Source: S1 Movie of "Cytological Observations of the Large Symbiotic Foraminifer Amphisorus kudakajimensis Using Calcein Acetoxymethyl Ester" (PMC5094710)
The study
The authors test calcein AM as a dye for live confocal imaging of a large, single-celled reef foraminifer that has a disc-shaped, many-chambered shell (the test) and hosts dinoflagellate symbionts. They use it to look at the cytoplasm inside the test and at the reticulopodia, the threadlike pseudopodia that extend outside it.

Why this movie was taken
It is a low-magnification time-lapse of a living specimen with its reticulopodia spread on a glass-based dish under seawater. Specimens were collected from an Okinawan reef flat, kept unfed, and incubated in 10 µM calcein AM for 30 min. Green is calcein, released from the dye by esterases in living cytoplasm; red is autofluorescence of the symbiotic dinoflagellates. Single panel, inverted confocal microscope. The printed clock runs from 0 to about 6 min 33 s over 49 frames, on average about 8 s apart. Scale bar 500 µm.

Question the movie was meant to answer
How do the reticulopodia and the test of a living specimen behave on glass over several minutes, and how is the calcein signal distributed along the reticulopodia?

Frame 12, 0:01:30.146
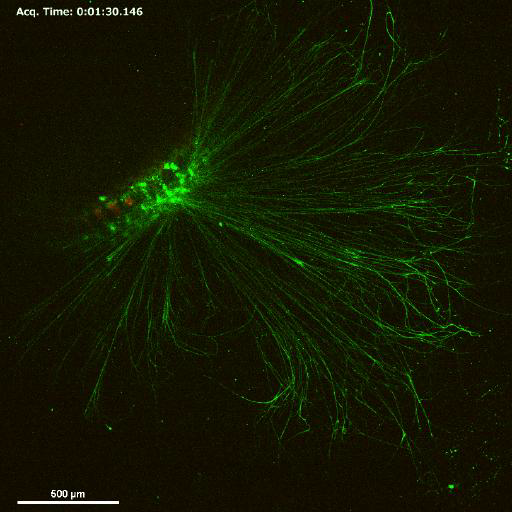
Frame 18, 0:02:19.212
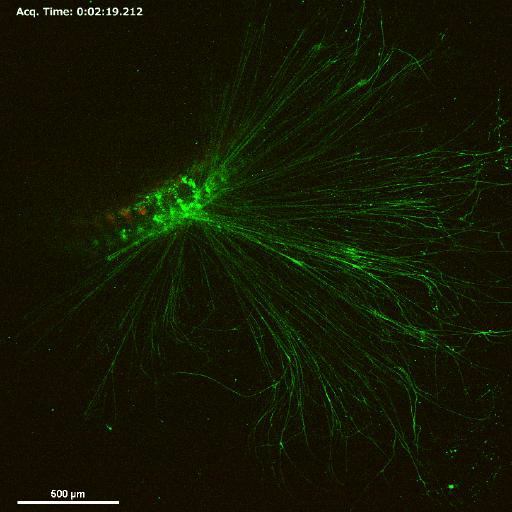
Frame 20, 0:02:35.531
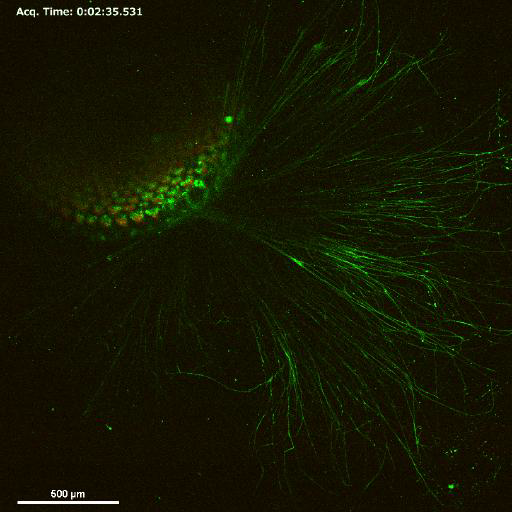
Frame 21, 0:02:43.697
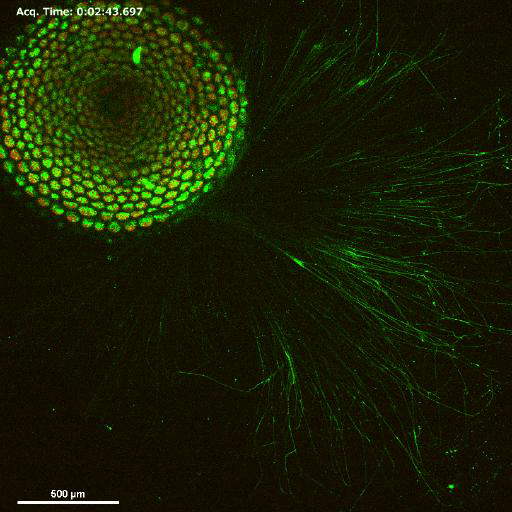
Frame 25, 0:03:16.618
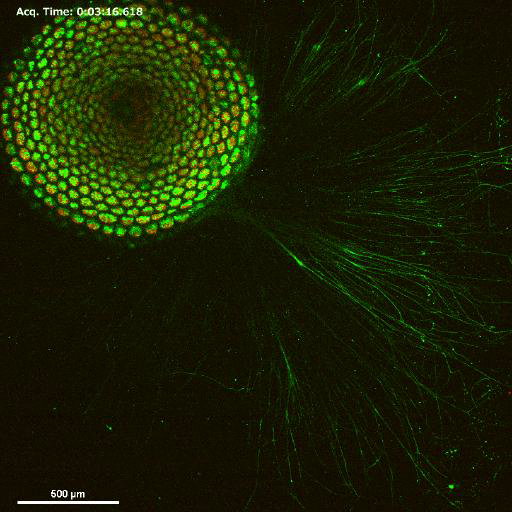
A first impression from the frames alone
The trailing fan weakens before the fall and disappears as a whole sector when the test drops. Seen: a tuft at the outer end of the trailing fan is clear around frames 11-14 and faint by frames 16-18, before the test falls. Between frames 18 and 21 most of the trailing fan becomes undetectable out to several hundred µm from the rim, while glass-bound specks and forward distal threads remain in focus. Faint straight threads are visible in this sector again from about frame 34. Inference: trailing threads may act as guy-lines for the upright disc, and their release may help trigger the fall. The notes treated dimming here mainly as a consequence of the fall or of focus; the early fading of the tuft raises the opposite order. Threads lifting off the glass could also explain it.

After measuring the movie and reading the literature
Trailing threads dim, not vanish, at the fall
In one filmed fall of an upright disc-shaped single-celled reef organism, its trailing threads dim rather than vanish, probably because they lift out of the microscope's thin plane of focus (height was not measured), and nothing in the film shows that threads letting go caused the fall.

This is one cell and one fall. The foraminifer stands on its rim in frames 6-19, threads fanned over the glass, then lies down between frames 19 and 21. The first reader saw a trailing tuft fade, then the whole trailing fan disappear, and suggested that trailing threads hold the disc up.

The tests that would decide this are missing: there is no z-stack of the fall, no tension measurement and no cutting. A weaker test of the focus explanation went against it: trailing threads did not look wider after the drop (7/15 crossings at frame 20, 7/12 at frames 21-22).

The early fading is real but local. The outer 40 pixels of the tuft lose about 64% of their signal between frames 13 and 19, while 40-90 px from the tip nothing is lost; the thread still reaches the same glass point. Glass specks stay bright. Trailing bright spots fade more often than others, 8/20 against about 19/163, but the sector as a whole weakens little, and distal forward threads lose contrast too.

The disappearance is a dimming. The trailing pattern survives unshifted (r=0.47 at frame 22, 0.33 at frame 24). Individual crossings are found at 15/20 in frame 20, but only 11/20 and 8/20 later, close to chance, so I cannot say that every thread survived. Near the rim, signal falls to about 0.4 in all directions alike; farther out the trailing sector keeps 0.48 against 0.78 elsewhere. Tips keep more than shafts in 6/6 measurable trailing rays. In the one reverse event, the same trailing pattern is dim while the disc is tilted and brightens as it stands up, although the 65-95 degree sector does not follow the expected gradient. Dimming therefore goes with tilt. Lifting of the rim, with threads sloping out of focus, is my best explanation (about 70%); height is inferred, helped by Fig 2G-H and S2. Detachment after the fall remains the main rival.

The guy-line idea is not supported. The disc falls up and left; directly opposing threads lie near 56 degrees, and those sectors are steady or rising beforehand. The trailing fan lies mostly to the side. No recoil is seen, though 8 s sampling could miss it.

The paper reports streaming and attachment spots, not the fall; anchoring by foraminiferal threads is known elsewhere. The other three movies cannot test it. Verdict: an ordinary local tuft change, plus a probable focus effect read as release.

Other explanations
1) Trailing threads are guy-lines whose release triggers the fall (about 7%). Its tests, tension measurement and cutting, cannot be run here. For: a trailing tuft fades first; spot fading is enriched, 8/20. Against: the disc falls toward about -124 deg, so directly opposing threads lie near 56 deg; the 40-65 deg sector is unchanged (13.0, 12.9, 12.9 at f11-13, f14-16, f17-18) and 65-90 deg rises. The trailing sector, 95-155 deg, is 39-99 deg away, so only its nearer part could resist. No snap or recoil is seen, though 8 s sampling could miss one.
2) Trailing threads detach or withdraw as a consequence of the fall, as main cause (about 20%); as a part contributor (about 35%). For: no widening, near-chance thread matching by f23-25, falling signal through f24-26, mid-distal excess. Against: unshifted pattern, tips kept better than shafts in 6/6 measurable rays; straight threads visible in the sector in f30-33 and f46-49, though these may be new.
3) Bleaching, operator refocus or display rescaling (under 3%). Against: steady specks and background.
4) The tuft's early fading is gradual lifting as the disc leans (about 10%). Against: loss is greatest at the tip and absent at 40-90 px.
5) The tuft's early fading is ordinary turnover or streaming (about 75% for that part). For: a second trailing tuft fades from 71-78 (f6-9) to 40 (f16) and forward distal threads lose contrast too.

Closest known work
PMC5094710 (opened, source; nearest): same movie, attachment spots and a suggested role in adhesive strength during migration; not the fall, fan or tilt-linked dimming. PMC10361809 (opened in passages): planktonic foraminifera anchored to flask walls by ectoplasmic roots and twig-like structures, retraction of a free projection in under 3 min; cites reticulopodia as an adhesion apparatus and anchors in benthic Cibicididae. Same: threads as anchors. Differs: species, no upright disc, no fall. PMC10642914 (not opened, abstract opening only): reticulopodia altering sediment fabric. Eight searches found no open paper on threads supporting an upright foraminifer. Left as new: only a single description of one trailing tuft fading before one fall, and of dimming that follows tilt.

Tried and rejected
Speck boxes placed by eye in a check missed the specks; replaced by detected specks. The 70-120 px trailing contrast in a check is contaminated by the test rim. 'Left thread A' and 'fwd bundle' profiles in a check peak at the window edge. The claim that threads broaden was dropped after a check. The claim that most trailing threads can be traced through f25 was dropped: it holds at f20 (15/20), not later. Normalising by thread length does not fully remove the trailing mid-distal excess. Automatic thread reach in a check is noisy and 5 of 11 trailing rays gave no tip value. Circle fits at f1 and f42 failed. Order within the 8 s gap f19-f20 is unresolved.

